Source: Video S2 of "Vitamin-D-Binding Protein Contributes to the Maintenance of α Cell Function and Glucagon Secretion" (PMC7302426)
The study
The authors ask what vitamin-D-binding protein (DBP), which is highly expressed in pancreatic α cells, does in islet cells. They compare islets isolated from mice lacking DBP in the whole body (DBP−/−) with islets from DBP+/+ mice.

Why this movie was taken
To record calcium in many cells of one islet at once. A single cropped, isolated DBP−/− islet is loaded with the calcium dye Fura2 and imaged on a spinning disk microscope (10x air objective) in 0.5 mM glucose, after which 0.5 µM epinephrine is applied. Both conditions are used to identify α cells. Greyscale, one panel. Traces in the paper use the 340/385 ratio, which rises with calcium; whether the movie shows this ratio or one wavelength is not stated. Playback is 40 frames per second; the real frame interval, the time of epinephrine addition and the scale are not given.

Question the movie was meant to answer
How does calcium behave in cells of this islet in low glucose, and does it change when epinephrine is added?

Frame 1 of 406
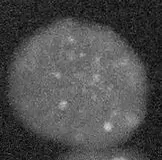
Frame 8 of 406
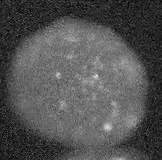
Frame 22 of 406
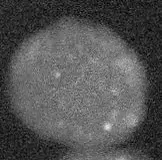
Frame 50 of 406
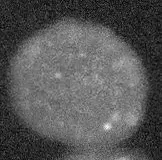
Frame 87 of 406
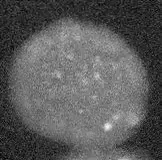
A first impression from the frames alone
Neighbouring central cells mostly take turns, and each joins a different shared rise. Seen: A is raised at about frames 1-12, 58, 70-87, 197-209 and 348-403. B is raised at about 12, 35, 93, 189, 260-267 and 301. They are clearly on together only near 12 and 209. Between 87 and 93 A gives way to B, and between 189 and 197 B gives way to A. B joins the 257-260 rise while A does not; A carries the rise after 340 while B is weak or absent. The notes describe single hand-offs but not a recurring alternation. Inference: one cell may inhibit the other (directly or through a δ cell), or they may be different cell types or carry different receptors. Small tilt or depth changes, or chance between two intermittently active cells, could also produce it.

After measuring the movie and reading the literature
Two neighbouring islet cells do not take turns
Two neighbouring cells that seemed in still frames to alternate are, in the full recording, a slow on/off cell beside a roughly regular spiking cell, and 11 of the spiker's 26 events fall while its neighbour is on, about what chance gives.

In an islet held in very low glucose, several cells keep raising and lowering their calcium. From stills, a first reader thought two neighbours near the centre took turns and proposed that one might inhibit the other.

First, what speaks against calling them independent. With 26 events in one pair, the overlap test would notice a halving of B's spikes during A's active time only 60% of the time, though a 70% loss 91% of the time. B's spikes also tend to be smaller while A is on (19 against 29, p about 0.15-0.19). And B is anticorrelated with a third cell beside A under one background method (r=-0.18 to -0.20, p=0.013), but not under the two others. Weak damping therefore stays open.

The cells are real and separate: after drift correction, averages show A alone, B alone, and both together, 8.5 pixels apart. A switches on for long plateaus (1-18, about 40-89, 194-218, about 336-406). B spikes 24-26 times, typically every 14 frames, apart from one long pause while A is off.

Turn-taking is not there. Of B's 26 events, 11 fall in A's plateaus, against 10.6 expected; other settings give 9 of 24 and 10 of 25, also at chance. Shared active time is 16.7% against 16.1%. The small negative correlation turns positive with local or islet-median background. No lag is special, and the apparent hand-offs at 87-93 and 189-197 belong to transitions no closer to B events than chance. Complete exclusion would be detected at once.

The impression came from sampling: the stills came within one frame of 12 of 24 B spikes and missed those at 54, 63, 77, 340, 368 and 384, when A was on. B is lower after 340, not absent.

The shared rises are partly right: B spikes at 259-273 while A is off, and A turns on near 336. Among 34 active spots, joining one rise was not detectably linked to joining the other (p=0.48).

The source paper plots low-glucose spiking and epinephrine responses (Fig 3C), and I found no pair analysis in the passages read. Nearest is PMC13655181, where alpha cells are asynchronous and weakly connected; mixed fast and slow activity is also described. Nothing new remains.

Verdict: in this pair, recurring alternation is a sampling impression. Cell identity, cause and weak damping are untested; they need staining and a somatostatin-receptor blocker.

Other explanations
1. Strong mutual or delta-mediated exclusion (under 2%): predicts few B events in A-on; 11 of 26 observed, power 0.91-0.99 for a 70-90% loss.
2. Weak or partial damping (about 10%): not excluded; power 0.32-0.60 for a 30-50% loss; the amplitude trend is in its favour, event counts are not. Needs an SSTR blocker and staining; cannot be run here.
3. One cell moving with drift or tilt (under 2%): fixed separate peaks, and both on together.
4. Focus change (about 3%): hard to reconcile with repeated spikes in B alone; no z-stack to test.
5. Background subtraction: explains the negative correlations, which disappear with ring or islet-median background.
6. Different receptors or cell types deciding which shared rise a cell joins: untested. Joining is not detectably linked between rises: 5 both, 7 first only, 13 second only, 9 neither of 34, p=0.48; other movie 13/7/10/14 of 44, p=0.14.

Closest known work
Nearest: PMC13655181 (passages opened): alpha cells asynchronous, weakly connected, heterogeneous; alpha activity inverse to neighbouring delta cells. Same: unsynchronised neighbours. Differs: identified cells, wild-type slices, glucose ramp; its alpha-delta inverse relation is what the first reader guessed, and is not detected in this pair. Nothing is left as new.
PMC9240067 (passages opened): at least three alpha-cell types; alpha cells not gap-junction coupled; single alpha cells have 30-60 s periods, like B's inferred 45 s. Differs: mainly high-glucose phase locking.
PMC7322681 (passages opened): no 'typical' alpha-cell Ca2+ signature at 1 mM glucose. Differs: no pairs in the passages read.
PMC11033163 (passages opened): fast and/or slow alpha-cell transients in low glucose. Differs: ER mechanism, no pairs in the passages read.
PMC3471958 (passages opened): low-glucose alpha-cell oscillations about 1.2 per min. Differs: no pairs in the passages read.
PMC13423930 (passages opened): applied somatostatin lowers alpha-cell Ca2+ through SSTR2; makes damping by a delta cell possible in principle. Differs: exogenous somatostatin, not alternation between two cells.

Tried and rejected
Drift or one cell; saturation; repeated frames; three backgrounds; three B centres; two thresholds for A; high-passed correlation (r=-0.03, p=0.75); lags within 30 frames (p=0.73-0.88); pre-330 frames only (7 of 22 events in A-on, 6.2 expected); hand-offs at A transitions (p=0.34); spike size; third cell; power. Survey (wide background): 34 spots, 24 close pairs (5-14 px), median r 0.13; 3 of 24 anticorrelated at p<0.05 (about 1.2 expected by chance), one being B with the third cell, which fails with ring background; the other two, (105,129)-(109,124) and (71,56)-(69,64), were not re-tested. 25% of both close and distant pairs are at or below -0.13.

